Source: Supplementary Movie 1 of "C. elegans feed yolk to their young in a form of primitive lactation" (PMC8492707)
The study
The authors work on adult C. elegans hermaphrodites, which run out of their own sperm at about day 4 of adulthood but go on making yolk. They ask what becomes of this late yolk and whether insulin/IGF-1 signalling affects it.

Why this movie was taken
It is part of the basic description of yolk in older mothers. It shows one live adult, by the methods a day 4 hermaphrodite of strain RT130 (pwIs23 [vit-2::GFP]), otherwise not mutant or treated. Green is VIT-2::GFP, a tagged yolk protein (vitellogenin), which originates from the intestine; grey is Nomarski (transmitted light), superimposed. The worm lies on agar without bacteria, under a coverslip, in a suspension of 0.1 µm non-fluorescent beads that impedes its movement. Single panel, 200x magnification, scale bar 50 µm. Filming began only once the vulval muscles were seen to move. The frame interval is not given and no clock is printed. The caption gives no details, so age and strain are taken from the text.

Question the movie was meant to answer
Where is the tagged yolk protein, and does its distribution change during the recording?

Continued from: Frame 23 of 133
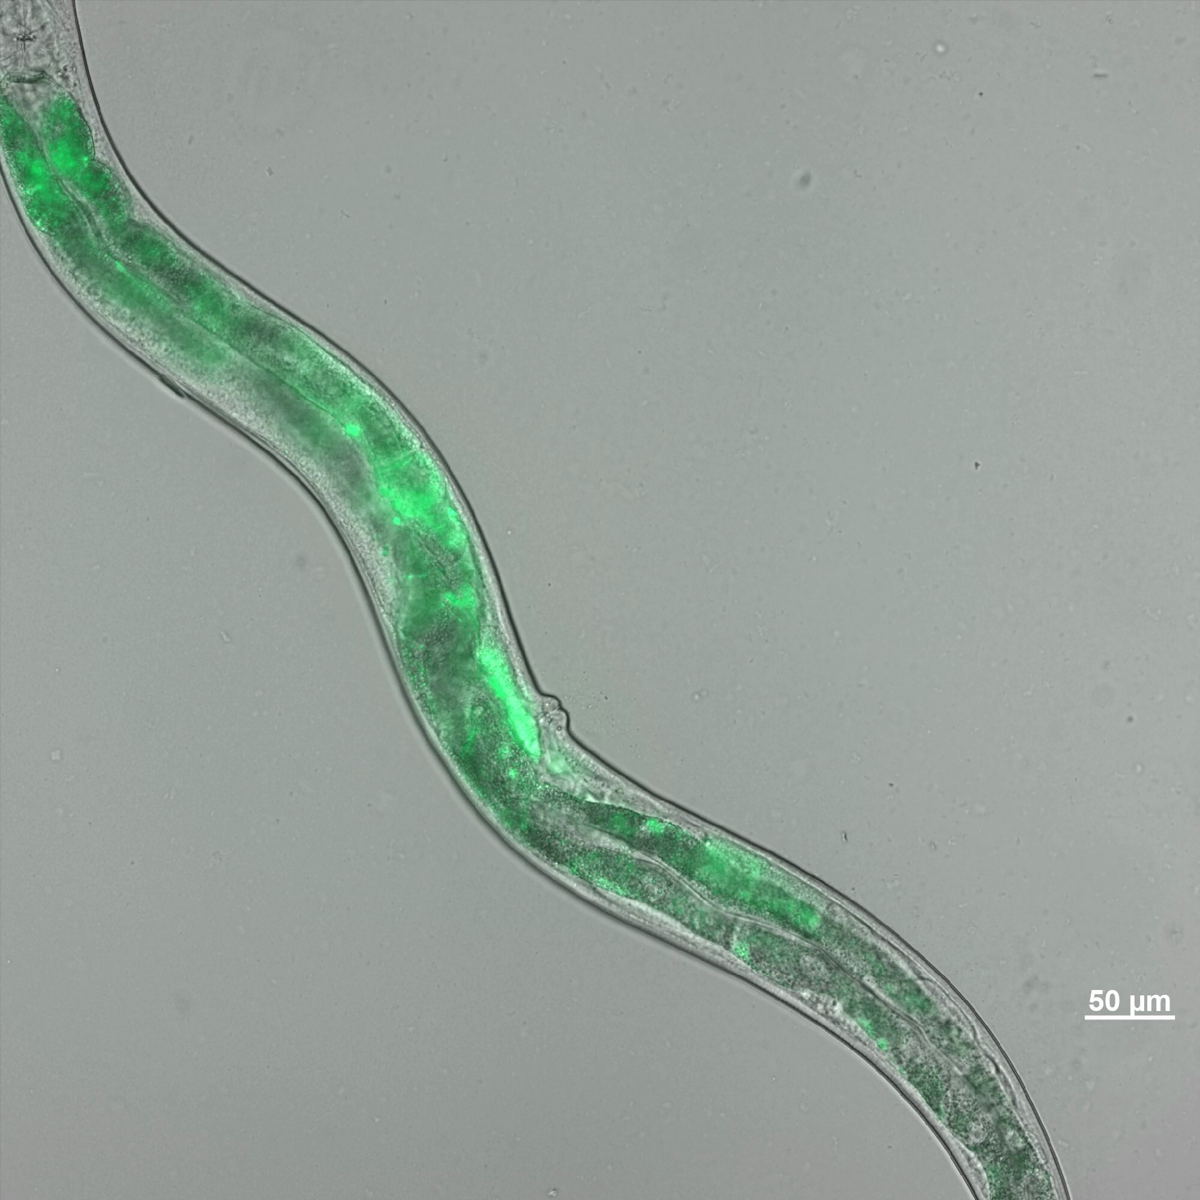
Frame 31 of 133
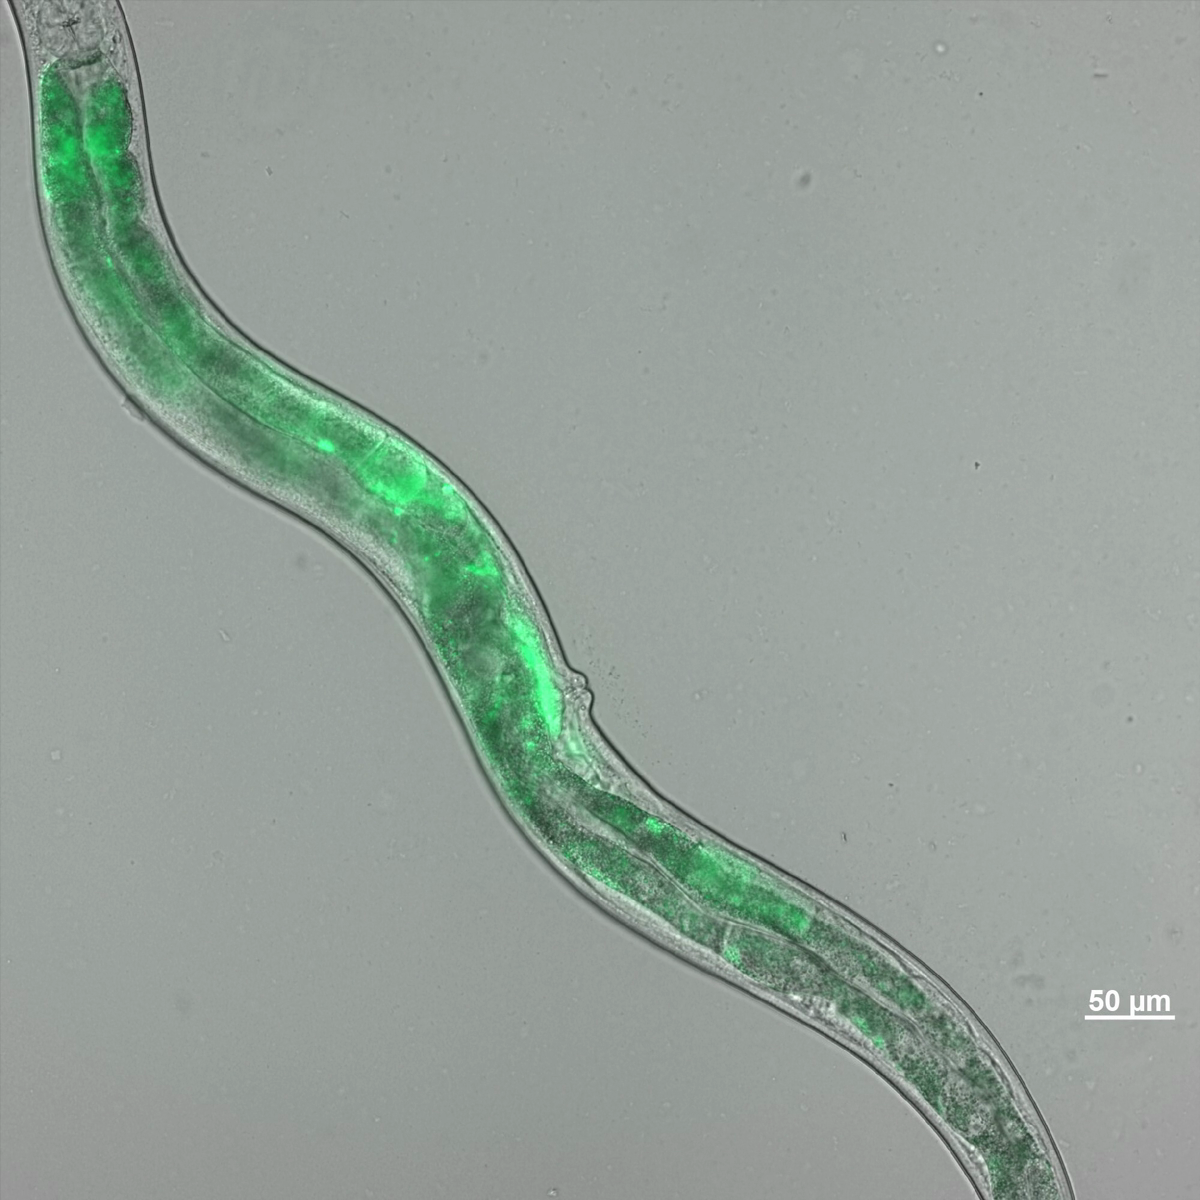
The worm is still holding its yolk while the next body wave runs backward. The ventral concavity that formed behind the pharynx moves toward the midbody, and the ventral bulge ahead of the vulva shifts back with it, gradually and steadily. Body-wall muscles are probably passing on a forward-crawling wave. The region toward the tail barely moves, so the beads still seem to limit progress.

The elongated VIT-2::GFP pool keeps its length and brightness, though its front edge becomes more ragged, probably as soft yolk is moulded by neighbouring tissue. The lips stay closed and only faint leftover specks lie outside. With the wave still ahead of the vulva, this fits bending helping expulsion but cannot test it.

The bright anterior patch becomes a rounder block with a clear boundary in front, which modestly strengthens the oocyte reading. The gut-side spot lengthens slightly and the small wedge persists, so no yolk visibly moves between compartments.

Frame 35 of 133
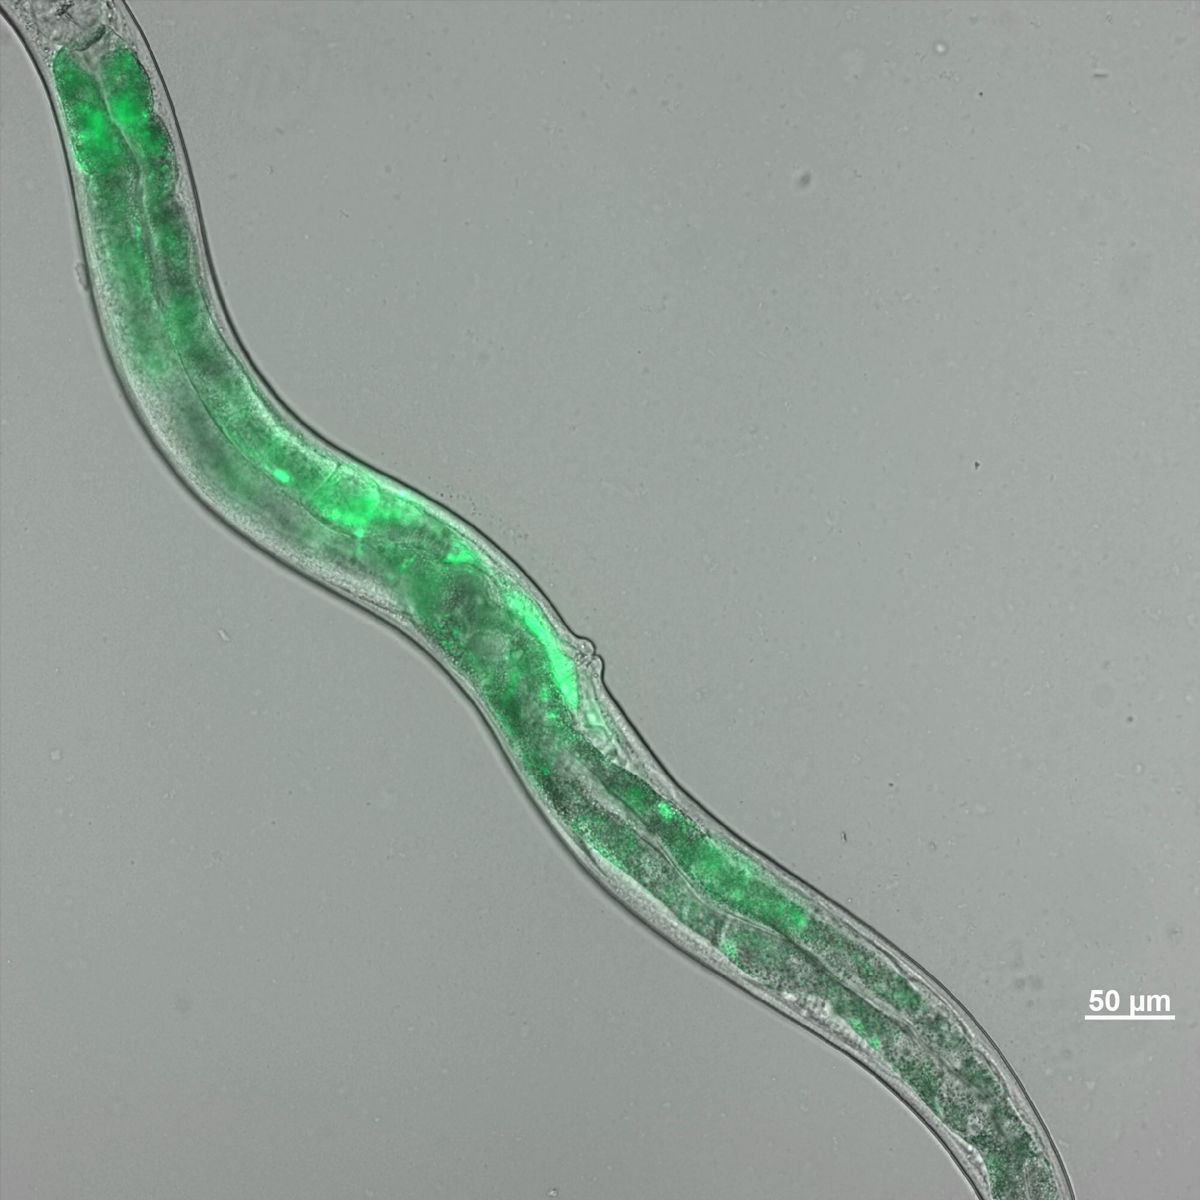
The worm is still retaining its yolk as the body wave continues backward. The ventral concavity slides from behind the pharynx into the anterior midbody, and the ventral bulge behind it now reaches close to the vulva, in small, even steps. Body-wall muscles on the ventral side near the vulva are therefore probably lengthened, which would not be expected to add pressure there. The closed lips and absence of new labelled material outside agree with that, but one discharge cannot establish a link with bend phase.

The elongated VIT-2::GFP pool bows with the convex body wall and keeps its length and brightness. It still lies apart from the small wedge ahead of it, so transfer between them is not evident.

The rounded anterior compartment now shows a dimmer interior with stronger signal along its rear and inner edge. This suits an oocyte bordered by soft yolk that the bend reshapes, although tilting into another focal plane could give the same pattern.

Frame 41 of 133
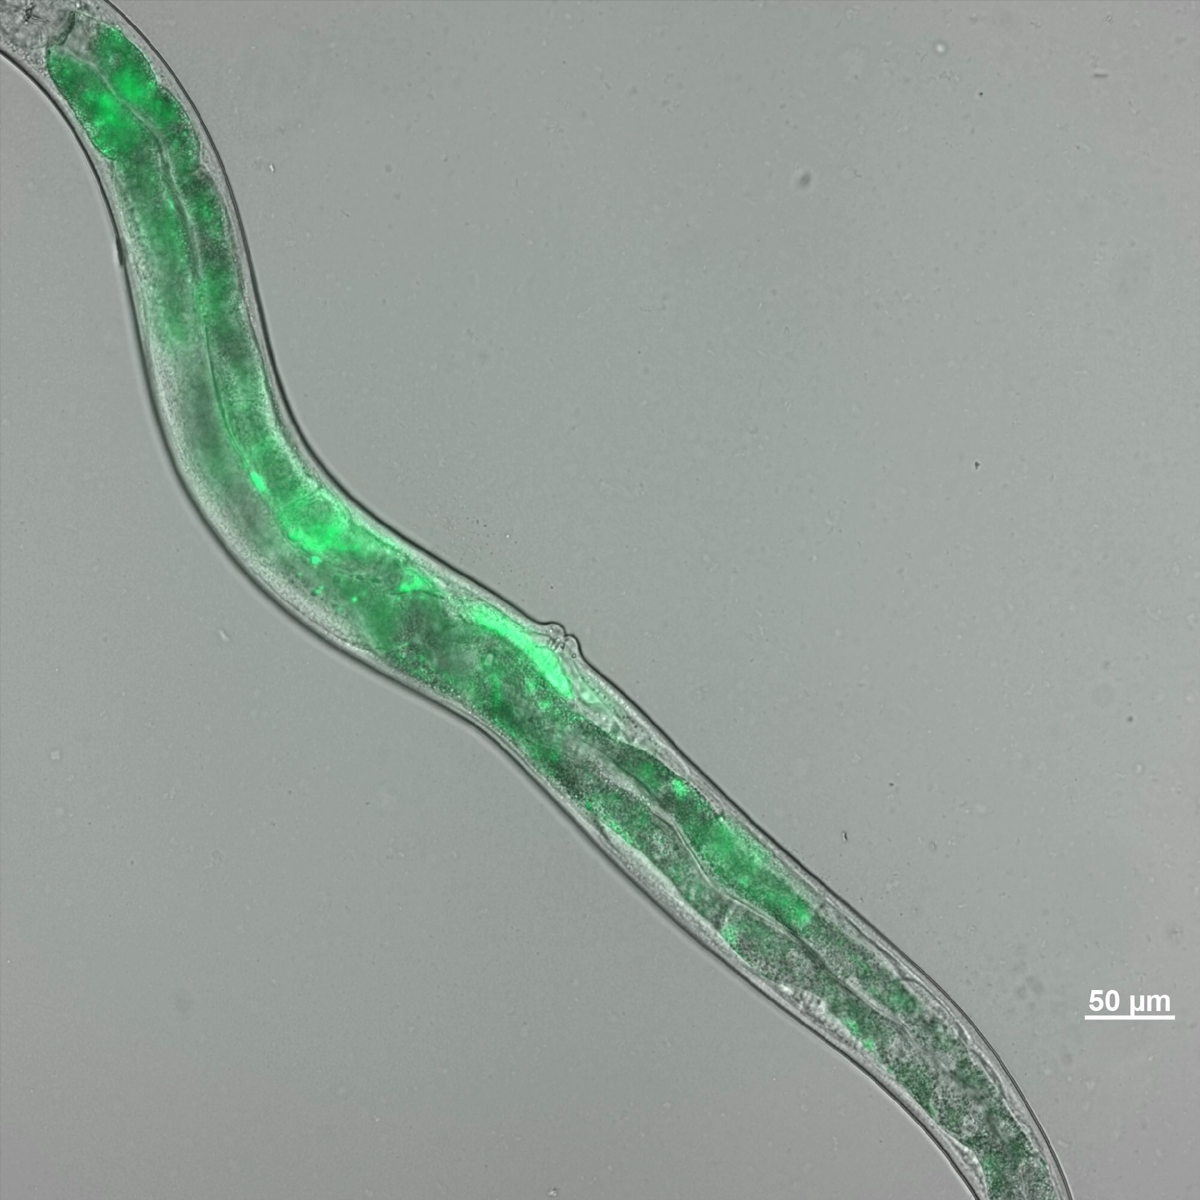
The worm's crawling wave is carrying a second squeeze toward the yolk compartments, and the yolk is still held inside. The ventral concavity moves gradually back and deepens just ahead of the bright anterior patch. The ventral bulge near the vulva flattens, so body-wall muscles there are probably beginning to shorten again. This resembles the posture that preceded the earlier discharge, so the coming frames will offer a second, still weak, test of whether bending helps expulsion.

As the bend arrives, the compact VIT-2::GFP spot again stretches into a streak along the gut boundary, as it did in the first wave. That repetition supports reversible deformation over yolk transport. The rounded compartment behind it keeps its bright rim, and a few small labelled points near its inner edge become easier to see, perhaps yolk droplets between organs tilting into focus. The elongated pool straightens with the body without visible loss, the small wedge remains separate, and no new yolk leaves the vulva.

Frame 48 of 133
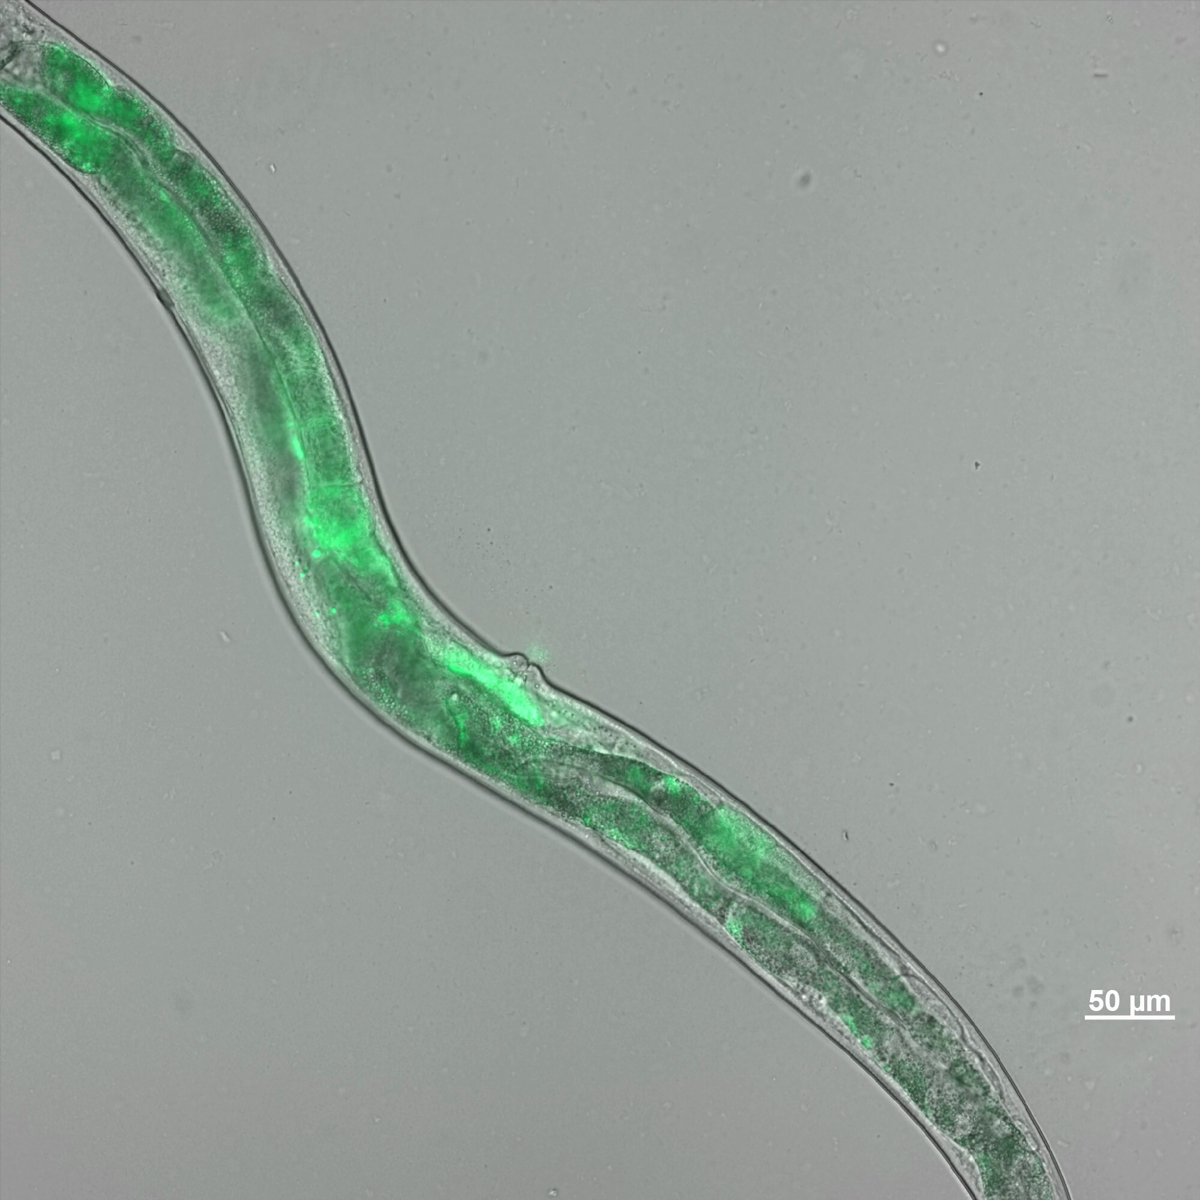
The worm has released yolk a second time. The vulva is clear through most of the interval, then a faint VIT-2::GFP puff appears at the lips in one frame step, is most distinct in the next, and is already thinning by the end. It contains no visible egg and looks smaller than the first cloud. Egg-laying muscles probably opened the passage briefly, although the opening is again unresolved.

The release comes as the ventral concavity travels back and deepens just ahead of the vulva, much as before. Two discharges at a similar bend phase strengthen the idea that body-wall contraction helps by raising pressure, or that egg-laying and locomotor muscles are coordinated, but two events could still coincide by chance.

The elongated pool keeps most of its signal; its front part looks paler and more uneven, through slight loss, reshaping or tilt. The gut-side streak thins again while the rounded compartment persists, so the yolk farther forward shows deformation without clear transport toward the vulva.

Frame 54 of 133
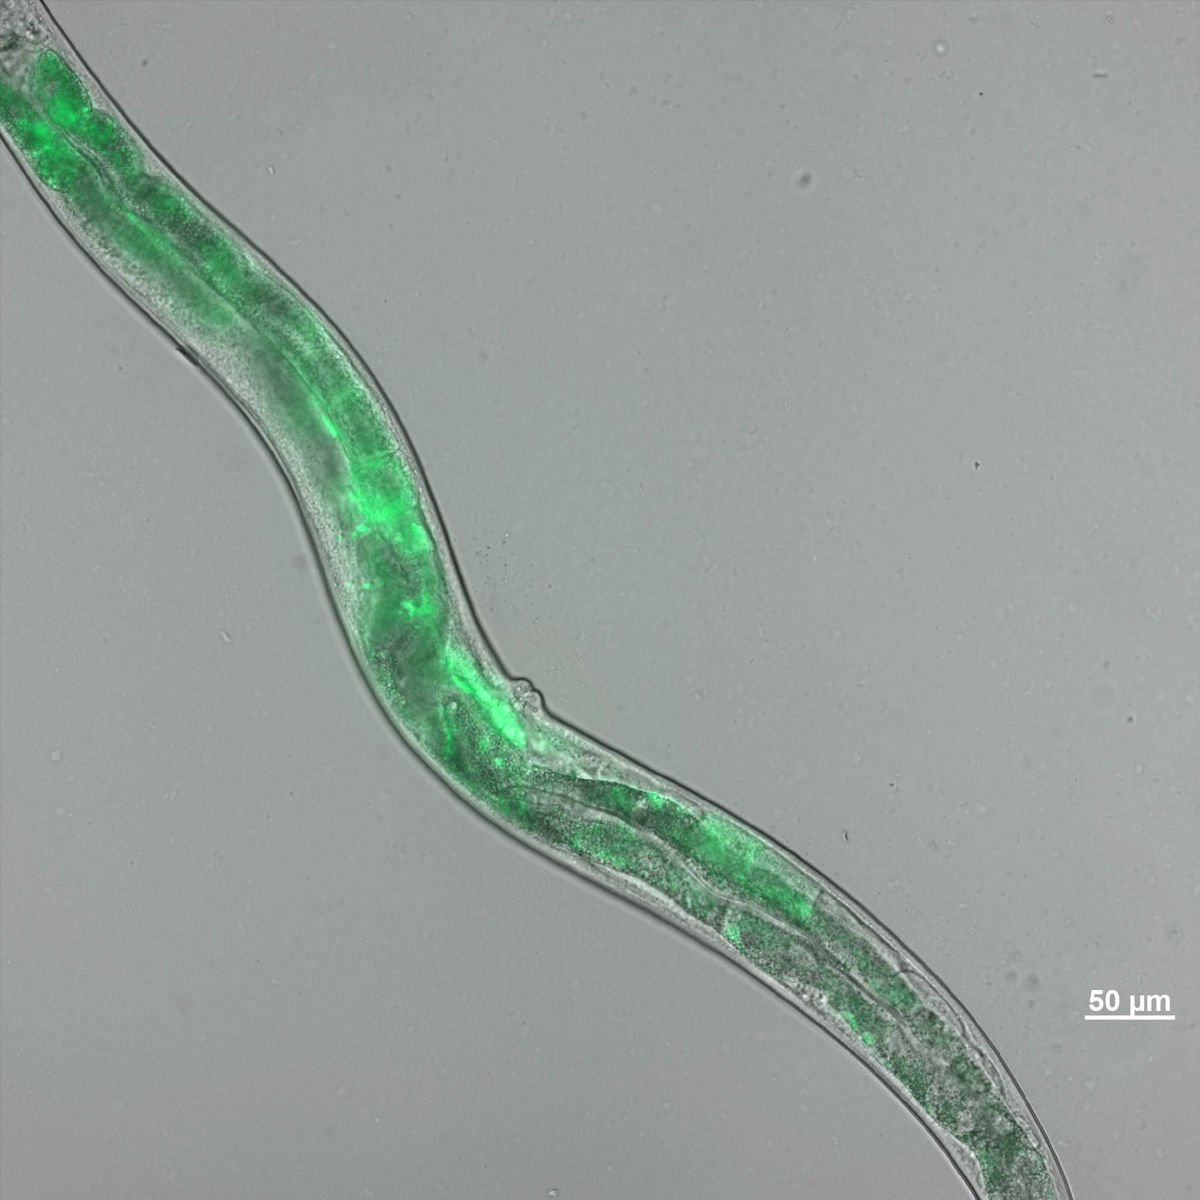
The second yolk release is over, and the worm is again holding what remains. The faint VIT-2::GFP cloud at the vulva disappears within about two frame steps and nothing replaces it. The lips stay closed while the ventral bend continues backward and tightens at the vulva. A sharp bend there is therefore not enough to expel yolk; a brief opening by the egg-laying muscles is probably also required, with bending at most adding pressure.

The elongated pool turns with the body and remains bright, but its front part becomes narrower and streaky. It looked similarly divided at this bend phase after the first release, so neighbouring tissue is probably moulding soft yolk, although a small loss or tilt could contribute. Farther forward, the rounded compartment becomes less distinct and a bright patch beside it stands out, without visible flow toward the pool. Behind the pharynx, the ventral bulge flattens into a slight concavity, probably the start of another crawling wave.

